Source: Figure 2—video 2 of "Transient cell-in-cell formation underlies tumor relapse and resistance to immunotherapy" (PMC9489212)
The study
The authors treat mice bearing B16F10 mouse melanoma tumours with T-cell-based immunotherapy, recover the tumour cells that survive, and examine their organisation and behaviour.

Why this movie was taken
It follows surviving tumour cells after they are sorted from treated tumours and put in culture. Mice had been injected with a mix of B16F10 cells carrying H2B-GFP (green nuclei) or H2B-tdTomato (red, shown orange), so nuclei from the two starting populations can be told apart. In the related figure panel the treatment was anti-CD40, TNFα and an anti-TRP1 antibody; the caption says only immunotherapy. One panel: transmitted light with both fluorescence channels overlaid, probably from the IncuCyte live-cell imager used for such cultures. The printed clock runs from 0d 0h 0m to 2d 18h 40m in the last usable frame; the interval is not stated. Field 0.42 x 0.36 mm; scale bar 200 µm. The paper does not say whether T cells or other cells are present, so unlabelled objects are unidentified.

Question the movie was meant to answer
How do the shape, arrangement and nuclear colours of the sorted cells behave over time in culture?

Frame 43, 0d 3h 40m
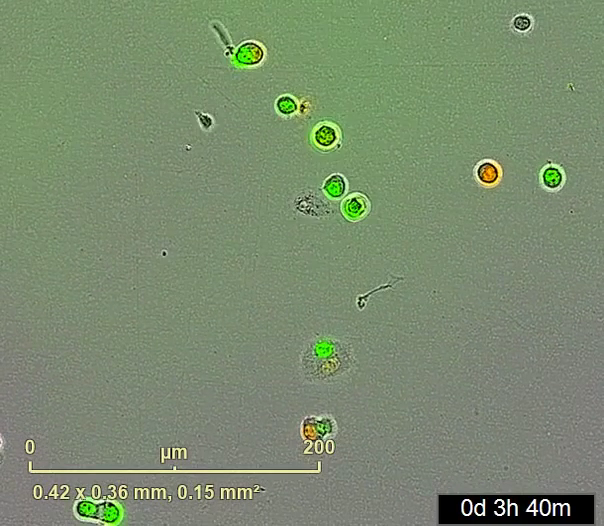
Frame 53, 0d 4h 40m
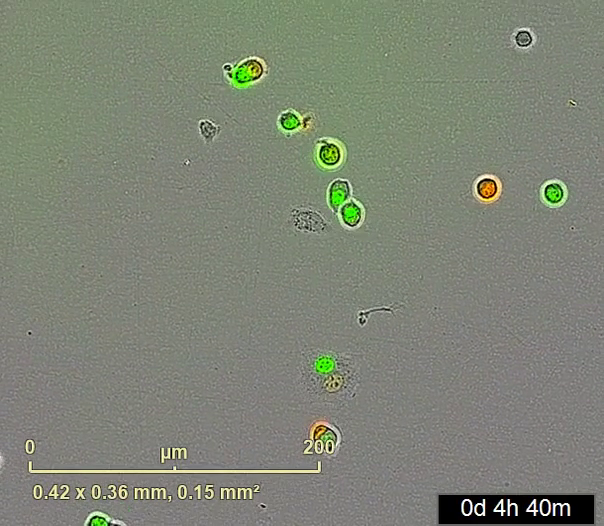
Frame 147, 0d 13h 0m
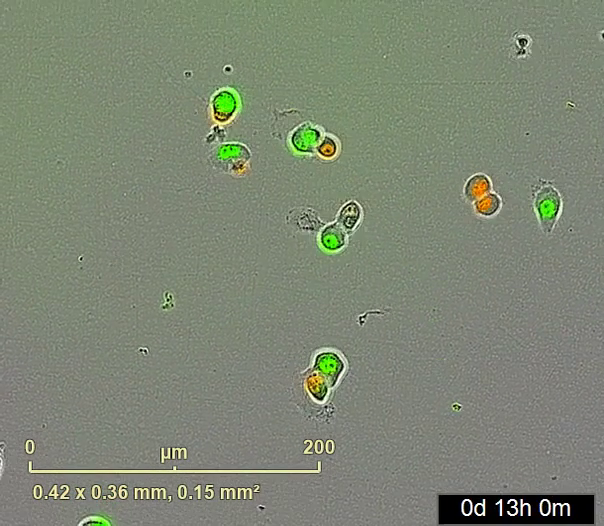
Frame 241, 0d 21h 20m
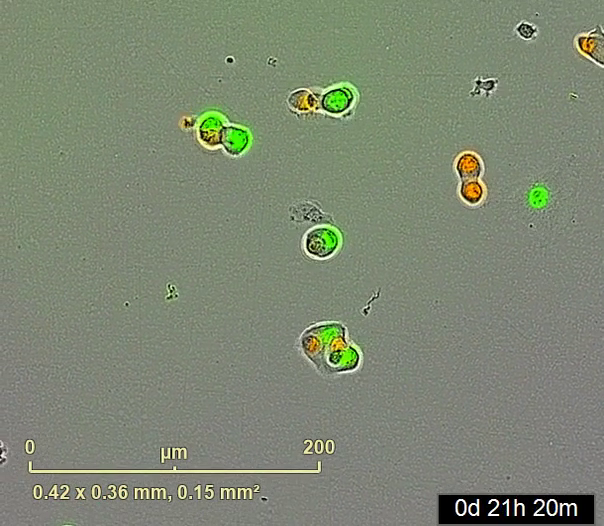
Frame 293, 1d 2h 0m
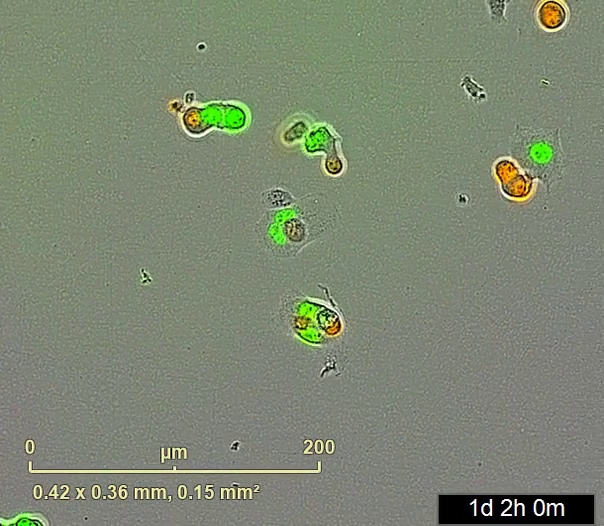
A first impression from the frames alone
Nesting looks reversible: partners enter shared outlines, then some come out alive, spread and migrate. Seen: in the upper group, tdTomato sits inside a GFP crescent with a sharp double rim (about 1 d 4 h to 1 d 8 h), then lies beside GFP again at 1 d 10 h with no obvious damage. In the middle cluster, two tdTomato cells lie within the shared outline for many hours, then separate by 1 d 23 h, spread and crawl. Inference: a survivor could be held inside or against another tumour cell for a time and re-emerge viable, so the joined state would be a temporary arrangement and not only cannibalism or fusion. If enclosure is real, it could shield the inner cell during treatment. The movie has no membrane marker and no immune attack in view, so neither enclosure nor protection is proven.

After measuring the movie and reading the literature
Clumped tumour cells part; some partners are lost
Two of about nine red-marked tumour-cell bodies that shared an outline with green-marked cells in this film moved off alive, as the paper reports for such cells, but neither can be shown to have been inside another cell; one stayed in place and about six faded away.

The reader proposed that melanoma cells surviving immunotherapy can enter a partner's outline and come out alive. The decisive test, whether the leaving cells were ever inside, cannot be run: no membrane label, no z. A nuclear-ring proxy failed. What can be scored is who stays and who goes.

I followed four mixed groups, about nine red bodies. Two left alive, one was retained, about six lost their signal; four of these six belong to one event.

The two leavers are in the middle cluster. Both are spread outside the green cells at frames 353-361, compact with them at 365, and part at 523-533, then crawl to the end. During the roughly 13 h together they mostly form a lobe of their own behind a neck. One had been flanked by greens at 331-343 before slipping out at 345, so brief enclosure is possible. One of the two seems to be a host: a green body beside its nucleus, later in a vacuole, fades from 98 to background while the lower green cell dims only by about a third. Its identity through the compact phase is inferred.

The upper pair, the clearest nest, is not released. At 1d10h red and green lie end to end in one outline, and what pinches is a second green cell; the red is still rimmed at the end.

On the right, red signal falls from 1391 px to 0, and below from 401 to 0, while released red nuclei hold at 799 to 832 px. Loss after engulfment is the natural reading; cause and mechanism are untested.

Among five other movies, one repeats compaction and dispersal after T cells are washed off. There most red cells disperse healthy, which favours the paper. Another shows enclosure by membrane label without exit.

The paper makes the claim in its title and cites this movie for it. It calls the structure reversible and rarely cannibalistic, shows single colours by day 4, true nesting in z-stacks and lower caspase signal in inner cells. Fig 2 supplement 1 shows treated tumours but no exit. Release of inner cells was already reported for entosis, at 12-18%, as were the shielding idea and reversible entrapment.

So the finding is not new. The upper half of it is wrong, the middle half is real as parting, not as proven exit from inside. What is left is a caution limited to this field: the paper's 'all cells disseminated' does not describe it.

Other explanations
1. True enclosure with live release (the reader's and the paper's reading). For: paper's confocal and Fig 6-video 1; release known in entosis. Against here: 0 of 2 leavers was followed out of a clear concentric enclosure; the clearest nest stayed. About 30% for at least one middle red, under 5% for the upper group.
2. Heterotypic fusion. For: right-hand spindle with one green and several red nuclei in one outline. Against: red alone fades, with vacuoles around it; middle cells part with pure nuclear colours. About 5% for the middle; not excluded as an early step on the right.
3. Overlap in depth. Cannot be separated from compaction without z; could explain the upper double rim at 317-373.
4. Red cells on the right died for another reason and were then cleared. Not excluded; no death marker.
5. Artefact. Padding exists but each event spans many unique images; released-nuclei control argues against bleaching; hand placement and overlay display limit all intensities to trends.
6. Shielding from T cells: not testable in this movie.

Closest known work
PMC9489212 (source; opened): nearest. Same claim of reversible nesting, viable exit and protection. Differs only in that partner fates in this movie are not counted in what I read.
PMC10907354 (opened, passages): review reporting that 12-18% of internalised MCF7/MCF10A cells are released, look normal and can divide; no immunotherapy.
PMC7563411 (opened, passages): review; inner cell may escape, and may hide from drugs or cytotoxic T cells.
PMC8885815 (opened, passages): reversible ROCK-dependent entrapment with donor exit filmed; different cell pair, gene transfer.
PMC10453162 (opened, passages): human melanoma lines engulf heat-treated cells; no release.
PMC5624876 (abstract in search only): staged entosis in adherent cells.
Left as new: only the fate count in this one field, a qualification and not a new phenomenon.

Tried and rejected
GFP ring fraction as a test of enclosure: failed, H2B marks nuclei and contact scores like nesting. Fixed-position green readings missed the body at some frames; replaced by a position-tolerant probe with floor and red-nucleus controls. The upper-group box in a check cuts the cell at x<205, so its fall from 273 to 88 px is not used; object areas from a check are, and these include smaller detections of the adjacent debris that I set aside by position. Two searches for immunotherapy cell-in-cell in melanoma gave only the source as relevant. Measurements against my reading: all green dims by about a third; released dispersal dominates in Fig 6-video 1; one red is briefly flanked by greens before leaving.

